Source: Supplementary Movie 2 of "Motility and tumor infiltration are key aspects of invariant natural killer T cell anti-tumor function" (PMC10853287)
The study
The authors use intravital imaging in tumour-bearing mice to study where iNKT cells, a type of innate-like T cell, are found and how they move, and test what macrophages and the adhesion molecule VCAM1 do to them.

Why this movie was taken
It is part of the basic description of iNKT cells transferred into wild-type mice. iNKT cells expressing GFP (green) were expanded in culture from mouse spleen and injected next to a subcutaneous MC38 tumour on day 8. MC38 tumour cells express mCherry (red). Live anaesthetised mice were imaged through a dorsal window chamber on day 10, about 48 h after transfer, with a two-photon microscope. Left panel: tumour periphery; right panel: inside the tumour. Scale bars 20 µm. The printed clock (h:mm:ss) runs from 0 to about 19 min over 300 frames, so about 3.8 s per frame; the methods state one image every 2.5 s, and this difference is not explained.

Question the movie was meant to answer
How do transferred iNKT cells move at the tumour periphery and inside the tumour, and does their movement differ between the two places?

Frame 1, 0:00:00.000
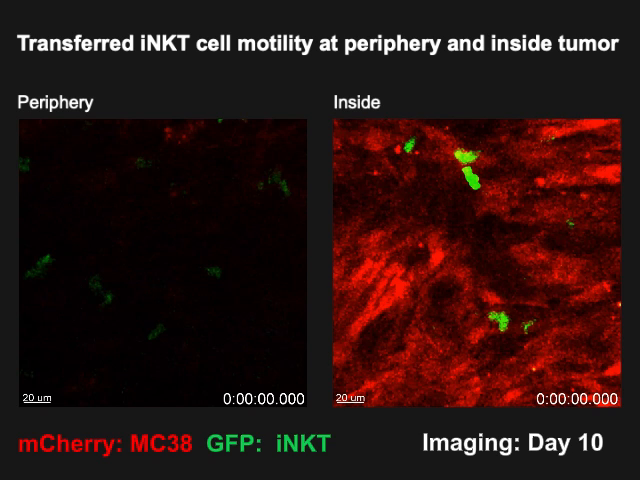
Invariant NKT cells are innate-like T cells whose semi-invariant receptor recognises lipid antigens on CD1d. In other tissues, such as liver sinusoids, they patrol by crawling and arrest when they receive antigen or cytokine signals. In solid tissue, T cells generally move by actin-driven amoeboid crawling, and their speed depends on adhesion, matrix, chemokines and the cells they touch. Here, culture-expanded GFP+ iNKT cells have had about 48 h to spread from their injection site beside an MC38 tumour, and the movie asks whether they move differently at its edge and in its interior.

At the periphery, scattered iNKT cells, several of them elongated or irregular, occupy tissue with very little mCherry, so few tumour cells surround them. Inside, some iNKT cells sit among dense, streaming bands of mCherry+ MC38 cells, showing that transferred cells are present within the tumour mass. One is stretched to roughly 17 µm, close to a broader neighbour; a polarised, crawling shape is possible, but so is a cell squeezed or held in place. The mCherry-poor gaps probably contain unlabelled stroma, vessels or host immune cells, including macrophages. Small GFP+ pieces may be cells only partly within the imaged depth. Shape alone cannot establish motility; the following frames must.

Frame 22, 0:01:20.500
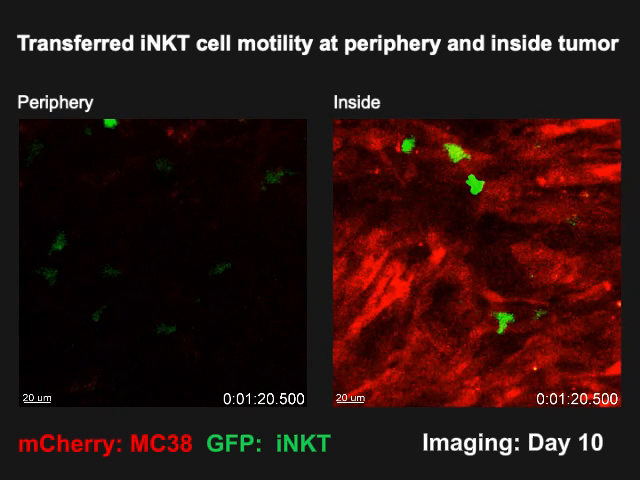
At the periphery the iNKT cells are actively crawling. Over 80 s, several shift by roughly 5-15 µm in different directions, which argues against passive tissue drift, and a bright cell enters at the field margin. Two apparently elongated profiles resolve into separating pairs of neighbours, so the earlier note's shape-based reading there partly reflected cells in contact or overlapping in projection.

Inside, movement is more mixed. The stretched cell first pushes its leading end about 4 µm forward, then draws up its trailing end by about 6 µm and becomes compact and lobed. This is probably a short crawling step ending in actomyosin-driven rear contraction and a search for a new direction, and it weakens the idea of a cell simply held in place. Its neighbour moves about 7 µm away, one cell hardly moves, and another mainly reshapes. A small, faint GFP+ body beside that last cell is the fastest inside, slipping about 12 µm away. The MC38 bands keep their places, so these are the iNKT cells' own movements. Crowding or adhesion may limit them, but antigen- or cytokine-driven arrest is also possible, and these few cells cannot yet establish a regional difference.

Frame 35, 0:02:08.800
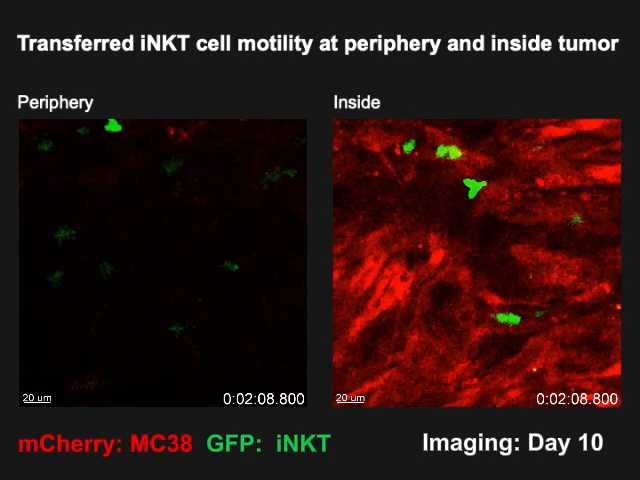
Inside the tumour the iNKT cells are now mostly remodelling rather than travelling. The cell deepest among the MC38 bands withdraws a side arm over roughly 20 s and ends as a bar about 18 µm long, yet its body shifts only about 3-4 µm. The compact, lobed cell splays into three arms without leaving its spot, while its neighbour retreats another 4-5 µm. Competing protrusions that win no lasting lead, or firm adhesion, could both give this active cortex with little net progress. The smallest cell stays put, so arrest remains possible for it.

At the periphery, several cells advance about 6-8 µm in 48 s, near 8-10 µm/min, a pace typical of crawling T cells in other tissues. Most now share a heading, unlike earlier, but the sparse mCherry+ material hardly shifts and a few cells go the other way, so drift alone is unlikely. A shared chemokine cue or aligned matrix is only a guess. One peripheral cell fades, probably by leaving the imaged depth.

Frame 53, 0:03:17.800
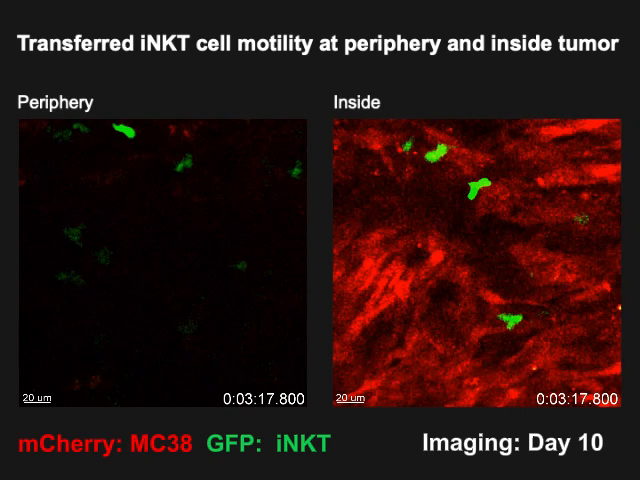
Inside the tumour, the three-armed iNKT cell settles its competition between protrusions: it gradually withdraws one arm and keeps a bent, two-ended shape. This supports the earlier idea of rival fronts, and actomyosin contraction probably clears the losing arm, yet the body advances only about 3 µm in 69 s. The cell among the MC38 bands does the reverse, pushing out a new side arm from its bar-shaped body while staying nearly in place. Their bilobed neighbour draws in its trailing lobe and travels about 9 µm, roughly 8 µm/min, so the tumour interior does not block crawling altogether. The smallest cell stays put but dims and shrinks, probably by shifting in depth, which weakens the case for arrest.

At the periphery, most iNKT cells keep their shared heading and cover about 6-14 µm, several elongating, while the sparse mCherry+ material holds its place. Such persistence fits sustained polarity or guidance by tissue structure, though neither is shown directly.

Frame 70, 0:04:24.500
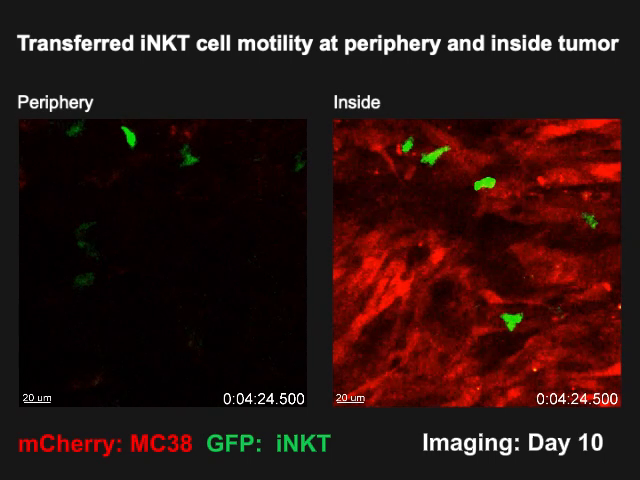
Inside the tumour, the bent iNKT cell turns its resolved polarity into movement: over about 40 s it draws up its lower arm, becoming a compact bar, and its body advances about 6 µm. The rear shortens more than the front extends, which fits actomyosin contraction of the trailing end. Its neighbour, which had been travelling, now slows to about 3 µm and stretches to about 25 µm, so motile and stationary phases alternate within one cell. The cell among the MC38 bands thickens into a triangle in place. A faint cell near the far margin brightens and branches as it moves about 6-7 µm, probably also rising into the imaged depth. The smallest cell brightens without moving, as a nearby mCherry+ process becomes clearer; a slight focus change could explain both, and arrest again remains possible.

At the periphery, cells still cover roughly 5-11 µm in 67 s, but their shared heading loosens. The brightest cell turns, and two faint neighbours approach each other, one moving against the earlier heading. This argues against a single uniform directional cue. Two other faint cells disappear, probably by leaving the imaged depth.

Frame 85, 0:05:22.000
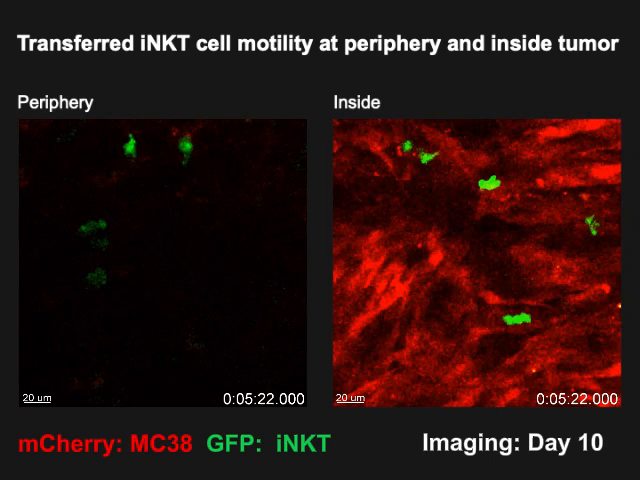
Inside the tumour, the iNKT cells keep remodelling their cortex but gain little ground. The cell among the MC38 bands progressively absorbs its side arm and returns to a bar about 20 µm long, shifting only about 4 µm. It has thus made and lost a side protrusion over roughly three minutes, consistent with local probing that never wins lasting polarity. The compact bar-shaped cell loses its brief momentum, raising a new lobe and moving about 3 µm. Its stretched neighbour shortens to about 13 µm, mainly by drawing in one end while the other barely advances. Actomyosin contraction could do this, but this cell and the smallest one dim together, so a depth change may contribute.

At the periphery, trackable cells move about 6-9 µm in 58 s. Three faint cells share a heading while two brighter neighbours move in opposite directions, again arguing against one uniform cue. The slower interior movement now recurs across intervals, but adhesion, confinement and signal-induced slowing remain indistinguishable here.

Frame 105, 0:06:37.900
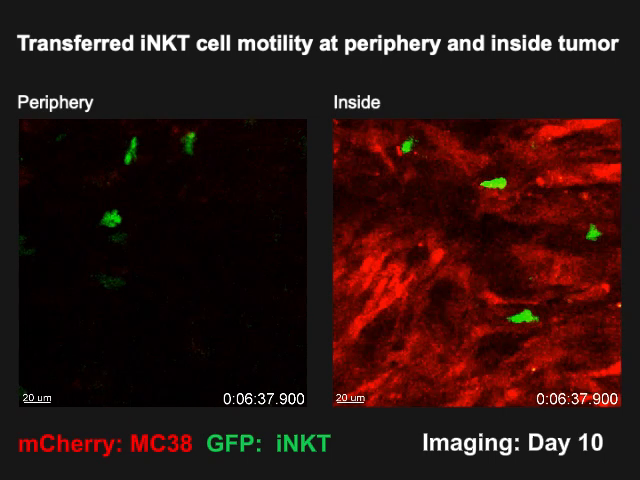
Inside the tumour, iNKT cells now creep slowly but steadily. The cell among the MC38 bands slides about 5 µm along its long axis in 76 s, tapering and ending with a slight side bulge. Its earlier probing without progress was therefore not a permanent hold. The compact bar-shaped cell absorbs its lobe and becomes a wedge with one blunt and one narrow end, the form of a polarised T cell, yet moves only about 4 µm. A branched cell to its side draws together and shifts about 6 µm. The cell that had been travelling toward the smallest cell reaches it, touching or overlapping it, then dwindles and is lost, probably by passing out of the imaged depth or behind it; the smallest cell itself stays nearly still.

At the periphery, three cells travel side by side for about 11-15 µm, near 10 µm/min, while two brighter cells mostly reshape and gain only 4-5 µm. Whole-field drift is thus unlikely, and a local tissue track could guide the three. Pausing also occurs at the periphery, so the regional difference is one of tendency.

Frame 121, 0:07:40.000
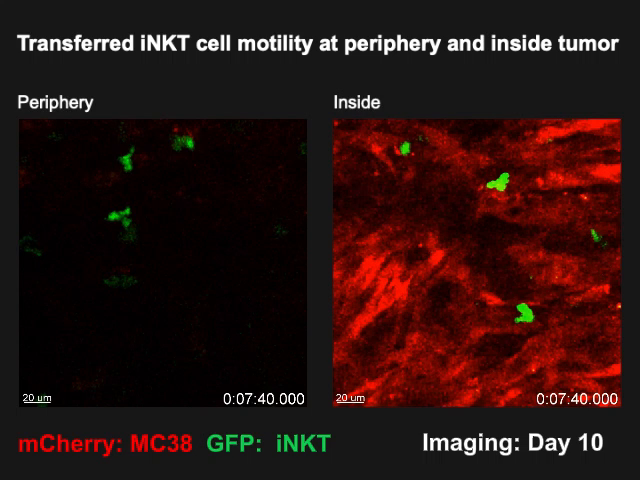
Inside the tumour, an iNKT cell now repolarises successfully. The cell among the MC38 bands grows its slight side bulge into a full lobe over roughly 30-50 s, then draws in the ends of its old long axis, so its length falls from about 22 to 16 µm. Its body gains only about 3 µm, but its axis turns steeply. Earlier side arms were lost; this one persists, as if a new actin-rich front had won while contraction cleared the old ends. The wedge-shaped cell pulls up its narrow end by about 5 µm as its blunt end forks, so its simple polarity breaks down again. The branched cell thins and dims late, as a faint trace of GFP appears just beyond it: it may be leaving the imaged depth or beginning to stretch away. Beside the nearly fixed smallest cell, faint GFP emerges on the side opposite to where its neighbour vanished, so that neighbour may have passed beneath it.

At the periphery, cells cover only about 3-10 µm in 62 s. One shortens into a fork as it advances; the brightest also branches and touches or overlaps a faint neighbour. The regional difference therefore narrows here.

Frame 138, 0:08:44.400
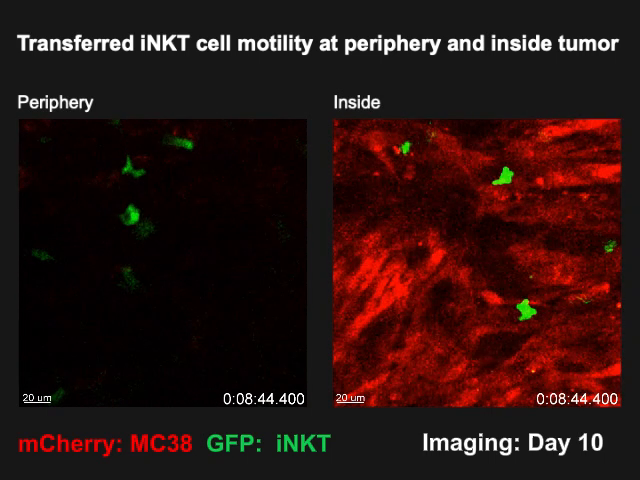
Inside the tumour, one iNKT cell makes the farthest single move seen there so far while the larger ones travel slowly. The branched cell near the margin dims in its old place as a compact body brightens about 12 µm away, both being visible together for a moment, and after 64 s the body sits about 14 µm from its start. A cell squeezing quickly through a narrow gap would do this, although one cell sinking as another rises is hard to exclude. The upper of the two large cells absorbs a side lobe within about 25 s, becomes a slanted bar and advances about 5 µm, with a broad leading part and a narrow trailing foot, as expected for an actin-driven front with a contractile rear. The lower one, beside a bright mCherry+ process, fills in its notch and puts out four short corners, shifting only about 3 µm, so rival protrusions probably again cancel out. The faint GFP beside the smallest cell drifts several micrometres away, so it was probably a separate, moving cell.

At the periphery, the brightest cell folds its arms into a rounded body, staying beside its faint neighbour. Prolonged contact is possible, though projection could mimic it. Other cells cover roughly 3-11 µm, and the forked one rounds up, then branches anew. Stop-and-go remodelling therefore occurs in both regions.

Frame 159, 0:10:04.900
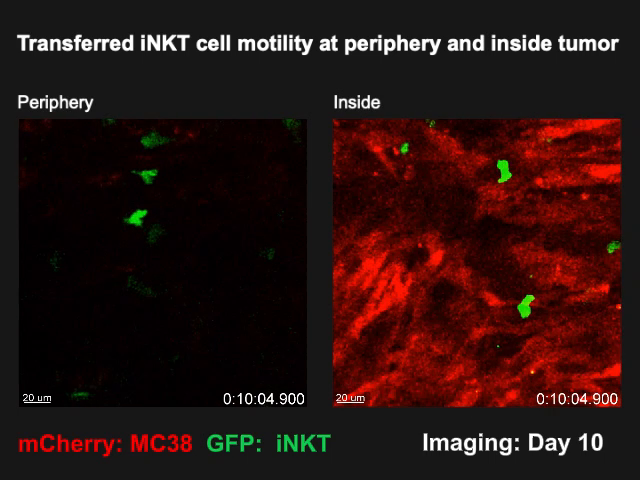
The regional difference widens again: peripheral iNKT cells travel while tumour-interior cells mostly reshape. At the periphery, two close neighbours crawl in opposite directions, one covering about 19 µm (near 14 µm/min) and the other about 11 µm as its fork sharpens, so neither drift nor one uniform cue can explain their motion. Several fainter cells advance 8-15 µm. The brightest cell spreads out of its rounded form and gains about 5 µm, while its faint neighbour pulls clear; if they did touch, the contact was brief, not a stable conjugate.

Inside, the upper large cell extends a side arm within about 40 s, holds it briefly, then absorbs it and becomes an upright bar, gaining about 4-5 µm. This ends the slanted polarity noted earlier. The lower cell reduces its four corners to a bent, two-ended body, moving about 3 µm. Its waist lies where the thin mCherry+ process crosses it, so it may be squeezing past or holding on to a tumour-cell process. Actomyosin contraction probably clears the losing protrusions in both. Such active cells are not inert, but adhesion, confinement or signalling could each limit their travel.

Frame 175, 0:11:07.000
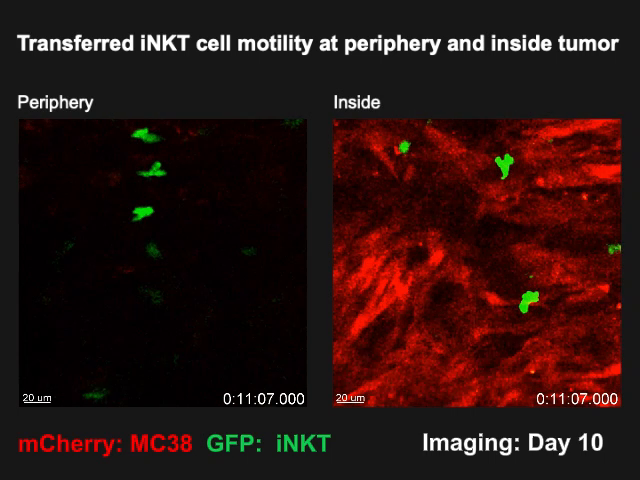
Inside the tumour, both large iNKT cells are trying to rebuild a moving front, but neither gains much speed. The upper cell first broadens at one end and tapers at the other within about 20 s, and then its broad end splits into two arms over the next 30-40 s, above a narrow tail. Its body advances about 4-5 µm, so this is slow crawling; probably the actin-rich front divides while the rear contracts, possibly around an obstacle. The lower cell swells its leading lobe into a hooked head beyond the mCherry+ process as its rear draws up, moving about 4 µm. The smallest cell stays put.

At the periphery, several faint cells cover about 11-15 µm in 62 s, two of them in opposite directions, while three brighter cells reshape and gain only about 5-7 µm. The brightest cell's former faint neighbour moves steadily farther away, which further weakens the idea of a lasting contact. The regional gap persists, but slower peripheral cells overlap with the interior range.

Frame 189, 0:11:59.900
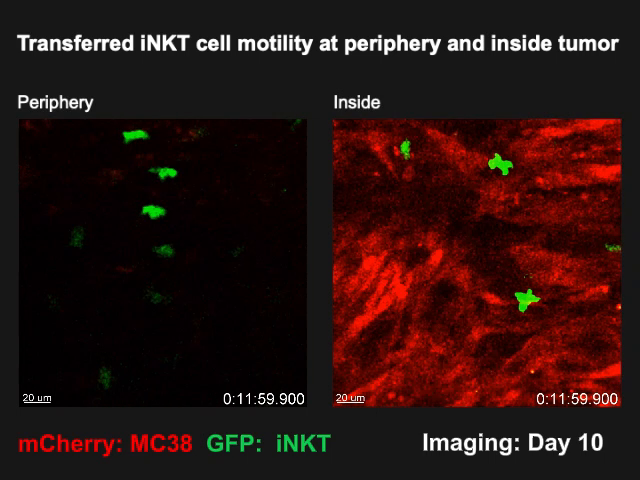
Inside the tumour, both large iNKT cells lose the fronts they were building and return to multipolar probing. The lower cell grows extra lobes from its hooked, two-ended body within about 25 s, then becomes star-shaped, its centre shifting only 1-2 µm. The upper cell keeps its forked head and narrow tail at first, then widens into four blunt arms, moving about 2-3 µm. Actin-driven protrusion is probably winning in several directions at once, with no single rear to contract. The smallest cell lengthens from about 8 to 13 µm near its old position, so it is deformable rather than inert, though a depth shift could contribute.

At the periphery, the three brighter cells now gain ground, each covering about 7-8 µm in 53 s. One heads opposite to the other two and becomes a compact bar, while its neighbour absorbs a side arm as it advances. A fainter cell turns and covers about 13-14 µm. Resolving protrusions thus accompanies travel here, while new arms accompany stalling inside.

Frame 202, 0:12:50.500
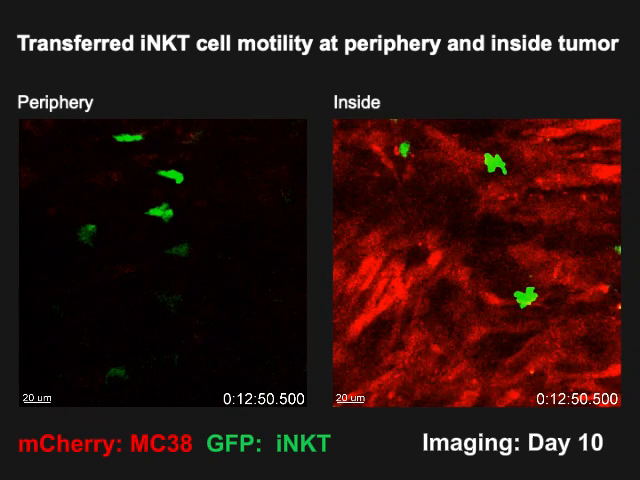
Inside the tumour, the two large iNKT cells diverge: one partly recovers a polarity, while the other clears arms without travelling. The upper cell merges its four blunt arms over about 35 s into a broad, notched end with a narrower tail opposite, and shifts about 4 µm toward the broad end, as expected for a protrusive front and contractile rear. The lower cell withdraws its longest arm within about 20 s but fills out into a lobed body, moving only about 2 µm. Resolving protrusions is therefore not enough for travel, which weakens the simple link in my last note; the cell probably also needs one dominant front and useful traction. The smallest cell shortens late to about 10 µm in place.

At the periphery, four fainter cells advance about 8-10 µm in 51 s with a broadly shared heading. The three brighter ones gain only 4-5 µm, and the one stretching into a thin bar moves the opposite way, again excluding whole-field drift.

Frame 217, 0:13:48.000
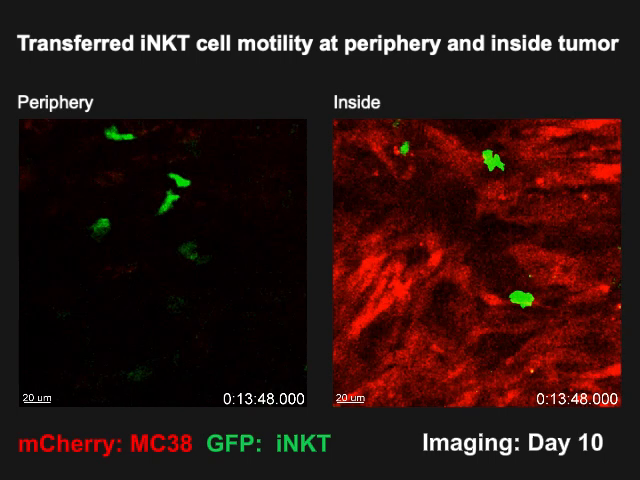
At the periphery, one iNKT cell repolarises and converts the turn into travel. This formerly triangular cell raises a new arm within about 20-25 s, draws in its old side arm and becomes a slanted bar about 9 µm from its start, as expected if a new actin-rich front wins while contraction clears the old one. It closes on a brighter neighbour that advances about 7 µm, but a narrow gap remains, so no contact is shown. Fainter cells cover about 6-11 µm, and one, at the far side of the group, covers about 16 µm (near 16 µm/min), as fast as it ran two minutes earlier, so high speed can be sustained here. The uppermost cell again moves the opposite way.

Inside, the lower large cell absorbs its lobes within about 25 s and settles as a compact oval, yet shifts only about 3 µm; its neighbour reshapes its fork with similarly little gain. The once-branched cell, which had paused beside the far margin, leaves the field there. The contrast again suggests that the missing step inside is not remodelling but effective traction or a stable front; adhesion and confinement remain inseparable.

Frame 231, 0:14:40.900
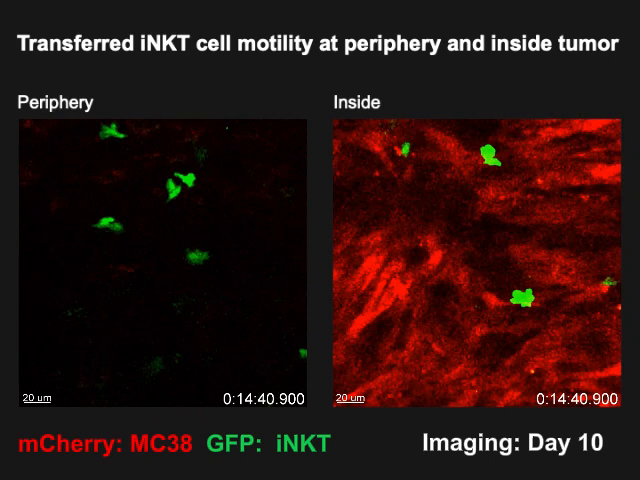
Inside the tumour, the upper large iNKT cell rebuilds a single polarity. Its fork closes within about 20 s, leaving a broad, rounded head and a narrow foot, and the body then creeps head-first about 4-5 µm in 53 s. This fits one dominant actin-rich front with a contractile rear, though at only about 5 µm/min. The lower cell does the opposite: its compact oval sprouts several blunt lobes while its centre shifts about 1 µm, so losing its old arms did not commit it to a direction. A faint iNKT cell also comes into view at the far margin, by crawling or a depth shift.

At the periphery, the slanted-bar cell forks at its front, draws up its rear and advances about 10 µm, nearly reaching its neighbour, which gains only about 5 µm and branches. Contact could be slowing that neighbour, but a thin gap still seems to separate them. A third, much dimmer cell comes into view nearby and heads toward the pair. The fast faint cell at the far side of the group covers another 16 µm (near 18 µm/min), while the others gain about 5-7 µm. The fastest peripheral runs thus far outpace any interior cell here, although the slower ones still overlap.

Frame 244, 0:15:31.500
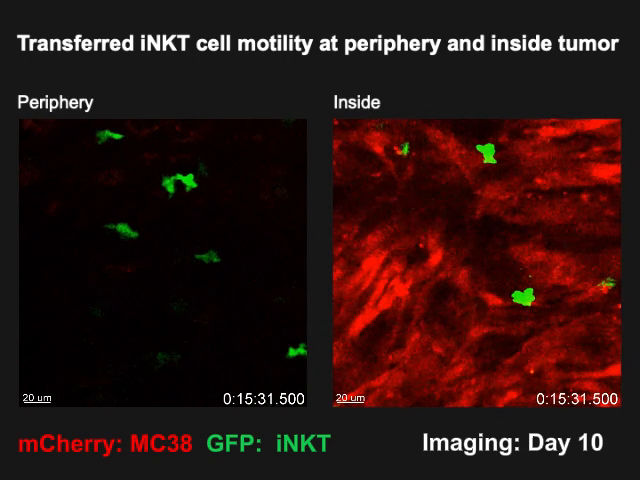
At the periphery, neighbouring iNKT cells now meet. The gap between the slanted-bar cell and its neighbour closes within about 45 s, and by the end a thin GFP+ bridge arches between their two bodies. The third, dimmer cell crawls about 11 µm (near 13 µm/min) and ends against the neighbour, so three cells are converging rather than two. The first two gain only about 3-4 µm, so contact may be holding them, but projection overlap remains possible and nothing shows signalling between them. Elsewhere, one cell draws its narrow tail behind a blunt front and covers about 11 µm (near 13 µm/min), the shape and speed of a polarised crawling T cell. Another cell crawls in from the margin against that heading, so drift does not explain the travel.

Inside, the upper large cell loses its recent single front: it draws in its foot sideways, then splits its head late into two arms, with its centre gaining only about 2 µm. The lower cell reshapes its lobes virtually in place. Inside cells thus again remodel without sustained traction or polarity, though adhesion and confinement remain indistinguishable.

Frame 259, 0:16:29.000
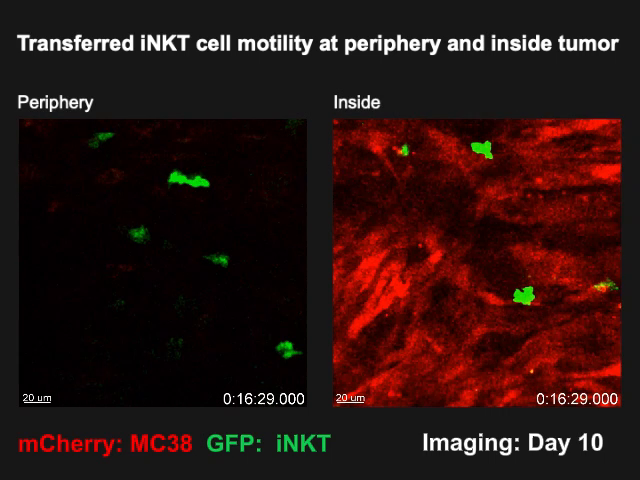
At the periphery, the meeting iNKT cells keep moving after contact. The third, dim cell sinks into the outline of the pair within about 30 s, while the thin bridge and the notch beneath it fill in over much of the minute, leaving one continuous profile about 32 µm long that probably holds all three cells. Its leading end then stands about 9 µm ahead and its rear about 4 µm, so my suggestion that contact was holding the cells in place now looks weak, although the arrival of the dim cell may add to the apparent advance. Adhesion between crawling cells or simple overlap could explain the joined outline; fusion or signalling is not shown. Another cell draws in its long tail, rounds up and advances about 12 µm. The newcomer crawls the opposite way, about 6-8 µm, with a broad, lobed front and a narrow tail, as expected for a protrusive front and contractile rear.

Inside, the upper large cell rearranges its arms and gains about 5 µm, while the lower remakes its lobes with barely 1 µm of travel. The smallest cell shrinks in place, perhaps by contracting or shifting in depth. The peripheral cells again convert reshaping into travel more effectively.

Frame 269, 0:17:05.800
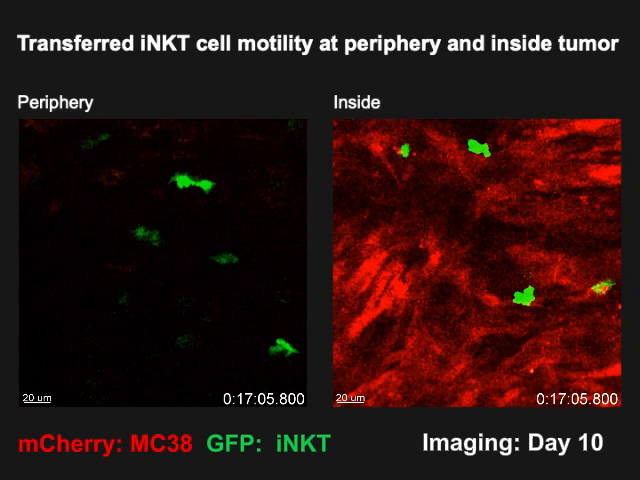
At the periphery, the joined iNKT cells begin to show themselves as separate bodies again. Their continuous outline narrows late to a waist between two bright masses as both move on about 3-4 µm. This argues against fusion and fits cells in contact or overlapping, although their slower pace leaves some drag from contact possible; the dim cell that joined them must still lie within one of the masses or outside the imaged depth. The newcomer keeps crawling against the general heading, its front splitting into two arms as it gains about 4 µm. The uppermost cell also moves that way and dims, probably shifting in depth. Other cells advance about 4-7 µm in 37 s, so travel here continues in both directions.

Inside, the upper large cell lengthens into a slanted, notched bar and creeps about 3 µm, possibly rebuilding a front. The lower one redistributes its lobes with almost no net movement, and the smallest stays put. The cell that came in at the far margin now lies over the end of an mCherry+ process that was already there and has not brightened, so contact or overlap is more likely than uptake. The lower cell's active but unproductive cortex persists while the MC38 bands stay in place, though the cause of its poor progress remains unresolved.

